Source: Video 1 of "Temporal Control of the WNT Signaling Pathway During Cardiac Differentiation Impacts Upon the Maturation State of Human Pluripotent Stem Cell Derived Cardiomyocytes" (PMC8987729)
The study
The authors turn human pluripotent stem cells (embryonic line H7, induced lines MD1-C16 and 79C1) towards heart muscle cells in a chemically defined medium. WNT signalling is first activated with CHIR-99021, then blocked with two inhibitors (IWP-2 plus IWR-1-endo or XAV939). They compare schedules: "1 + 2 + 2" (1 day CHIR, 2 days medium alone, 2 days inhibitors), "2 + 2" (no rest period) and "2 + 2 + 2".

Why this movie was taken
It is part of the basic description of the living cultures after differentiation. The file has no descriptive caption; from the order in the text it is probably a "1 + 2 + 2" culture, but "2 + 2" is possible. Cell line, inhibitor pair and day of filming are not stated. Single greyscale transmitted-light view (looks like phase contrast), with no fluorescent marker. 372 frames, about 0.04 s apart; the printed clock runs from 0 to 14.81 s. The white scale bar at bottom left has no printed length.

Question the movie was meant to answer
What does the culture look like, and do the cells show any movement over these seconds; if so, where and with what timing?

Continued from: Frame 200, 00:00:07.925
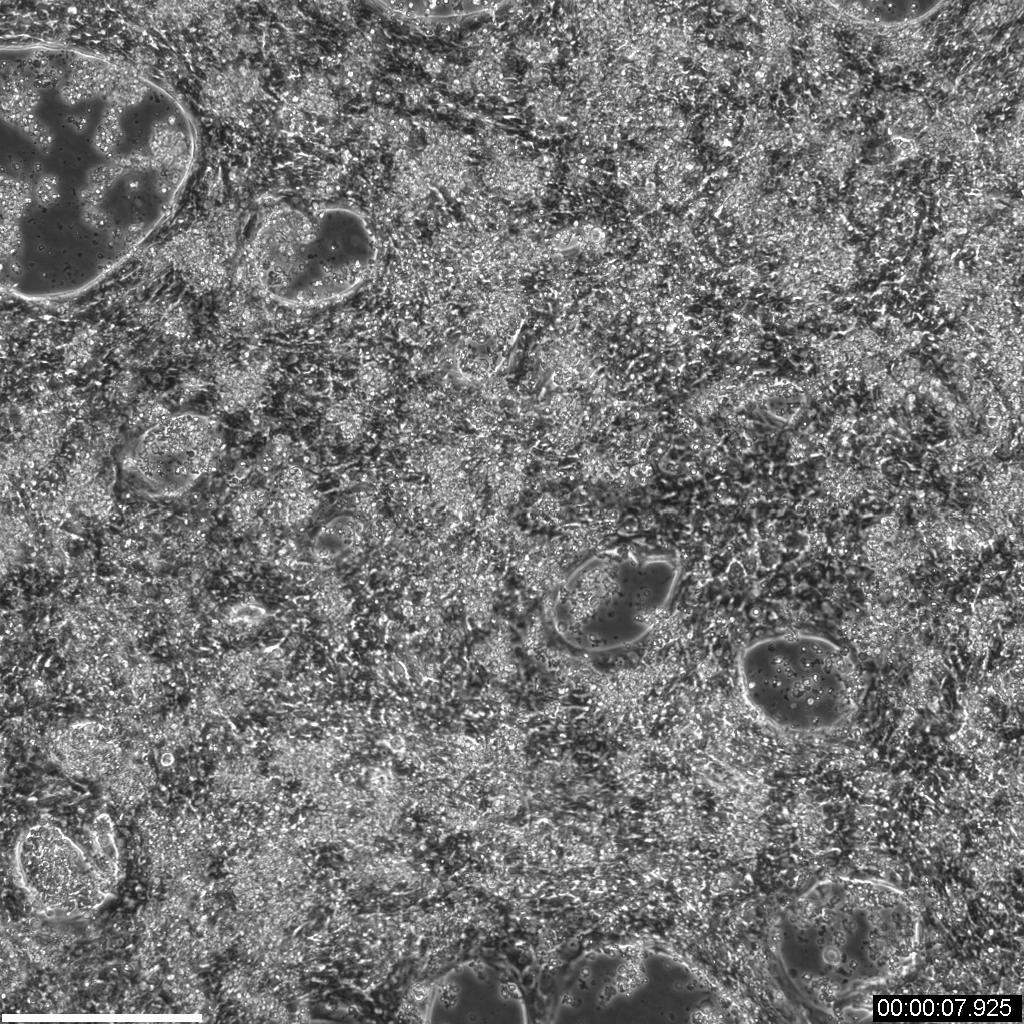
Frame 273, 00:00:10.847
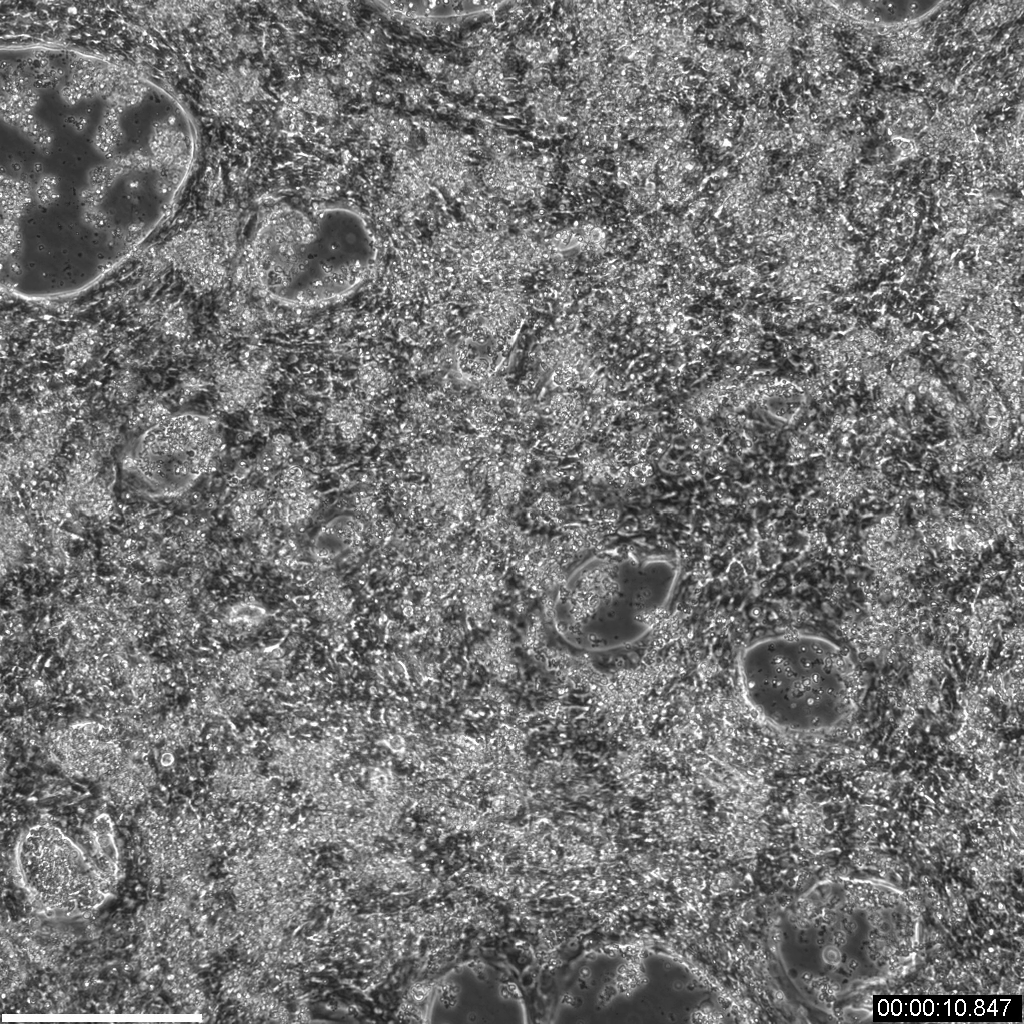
Three more turns pass with no sign of fatigue. The lower central tissue is carried through the same excursion each time, its size varying by less than 1% between beats, and the oval gap's near rim is pulled inward at about 7.95, 8.95 and 9.91 s. The front keeps its clockwise path around the central gap.

Continuous circulation makes a steady demand on the cells, because they are re-excited as soon as the wave comes round. Relaxation needs ATP, both to detach myosin from actin and to pump calcium away. Full re-lengthening of each region before the next front suggests that energy supply and calcium clearance keep up, with no contracture, although calcium is not measured.

Fast, regular twitches conducted as a wave fit cardiomyocytes better than smooth muscle, which usually contracts more slowly, or skeletal muscle, which usually needs nerve input. What remains unresolved is what started the circulation, and how much of the movement between fronts is passive: tissue ahead of a front is stretched, so its later recoil can pass for contraction.

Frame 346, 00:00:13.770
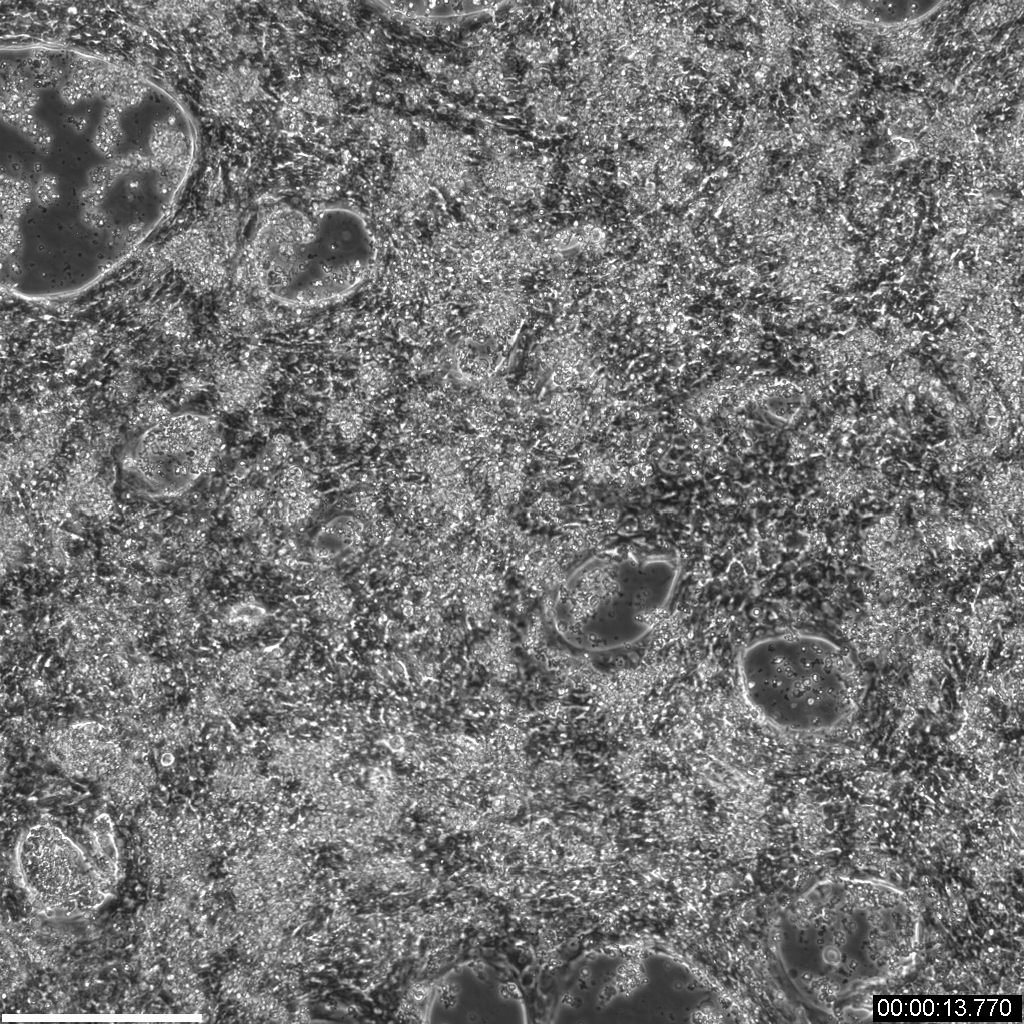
The wave completes another three turns at about 61 per minute, and each region shortens in the same order and at the same point of the cycle. The oval gap's near rim is pulled inward at about 10.87, 11.87 and 12.83 s. Beat intervals vary by only about 0.01 s, and no turn is early or missed.

Such regularity is expected of a wave held on a fixed path, because travel time sets the period; a single stable pacemaker would also be regular, but would more simply give a front that spreads, leaves and is followed by a pause. The rate is slow for re-entry: circulating waves ran at about 2-4 per second in rings of human stem-cell-derived heart tissue (PMC7070090), and one in a rat culture turned in 0.255 s (PMC4452796). If this is re-entry, conduction is probably slow or local recovery long.

Gap outlines match those at 10.85 s, again near the same point of the turn, so adhesions and junctions hold under repeated load. The movie supports functional, connected cardiomyocytes, but not their proportion or their atrial, ventricular or nodal identity; troponin staining and calcium or voltage imaging would help.

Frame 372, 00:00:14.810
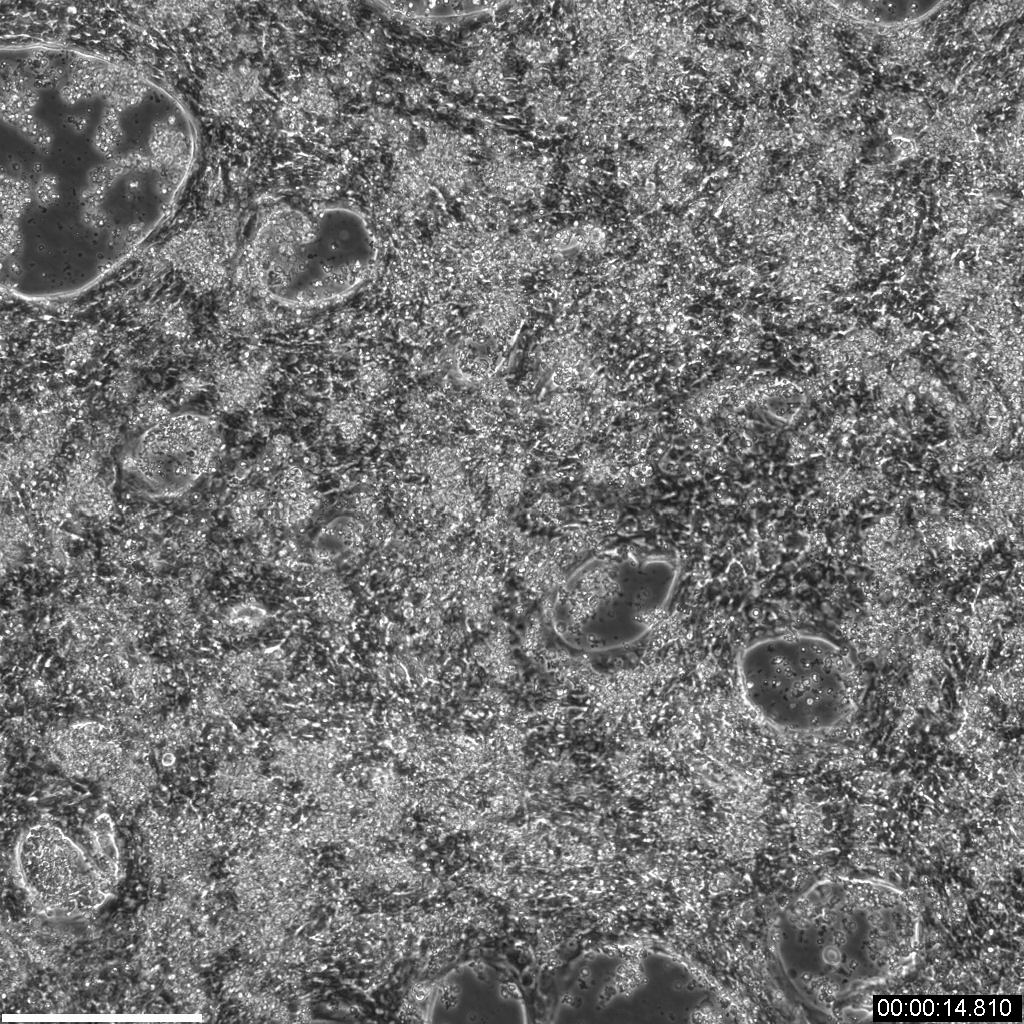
The wave makes one last full turn and has started the next as the movie ends, so the sheet is not at rest. The oval gap's near rim is pulled toward the lower centre at about 13.83 s, is still displaced at 14.3 s, swings back at about 14.5 s and is moving inward again by 14.8 s. In between, the front passes the left-hand gaps, the top and the right side in the same order as before.

At about 14.65 s the lower central tissue looks smeared. It is swinging quickly toward the right just then, as the front comes past the oval gap and the tissue below the central gap shortens, so this is probably motion blur from new contraction and not late relaxation.

The outlines at 14.81 s resemble those at 13.77 s because the wave is near the same point of its path. The culture therefore shows spontaneous, regular, conducted beating organised as a contraction wave that rotates around the central gap. Re-entry is the most likely cause. A hidden source outside the view cannot be excluded, and because motion can lag excitation unequally, voltage or calcium mapping would be needed to prove the electrical circuit.

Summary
The sheet is spontaneously beating cardiac tissue derived from human pluripotent stem cells. Speed and rhythm identify working cardiomyocytes, though no marker does. Each local beat is probably triggered by an action potential that admits calcium, letting myosin shorten the cells; removing calcium then lets the tissue re-lengthen.

The beat does not occur everywhere at once. A wave of shortening rotates clockwise through the field. In the first turn it lies below the central gap as the movie opens, reaches the left-hand gaps by about 0.3 s, the top by 0.5 s and the right side by 0.7 s, and passes the oval gap at about 0.84 s to re-enter the lower centre. It makes about 15 such turns, one every 0.98 s (about 61 per minute), with intervals varying by about 0.01 s. Some region is always shortening, so the sheet never rests as a whole. The pivot stays beside the central gap. The frames at 0, 2.96, 5.92, 10.85, 13.77 and 14.81 s look alike because they fall near the same point of the turn. No tearing, fatigue or contracture appears. Re-entry of excitation is the most likely explanation, but voltage and calcium are not imaged.

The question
The movie answers clearly whether the culture moves, where and when. The culture is a dense, nearly continuous, granular sheet interrupted by rounded gaps. Movement is widespread, largest in the lower centre, and ordered as a travelling wave. Comparing 0.00, 0.20, 0.44, 0.68 and 0.92 s shows this best: tissue is pulled first in the lower centre, then on the left, at the top, on the right, and in the lower centre again. The kymograph beside the oval gap shows the regular timing, but a single line cannot show the rotation. In the paper's companion recording, the wave instead crosses as a broad front about every 0.83 s and is followed by a quiet pause, so rotation is not simply how any beating sheet looks. The movie does not show which cells generate force, what started the rotation, how pure the culture is, or which differentiation schedule produced it.

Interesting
1. The contraction wave re-enters its own starting region in every turn. Re-entry would do this; a source outside the view whose wave bends around a line of block could look similar. Confidence is high for the rotating contraction and moderate for electrical re-entry, because contraction order need not match excitation order in such sheets (PMC7511828). Map voltage or calcium over the whole well, and test whether a timed stimulus resets or stops the rotation.

2. The pivot stays close to the central gap. Rotating waves in other cardiac cultures tend to pin to small heterogeneities (PMC10604593), so the gap or poorly coupled tissue beside it may be the anchor. Confidence is high for the fixed position and low for its cause. Stain connexin 43, troponin and stromal markers there, and compare cultures with and without gaps.

3. A turn of nearly one second is slow for re-entry: human stem-cell-derived rings ran at about 2-4 per second (PMC7070090). Slow conduction, long action potentials or slow calcium removal could contribute; local shortening lasts about half of each cycle. The timing is certain, its cause uncertain. Measure conduction speed and action potential duration, with a calibrated scale.

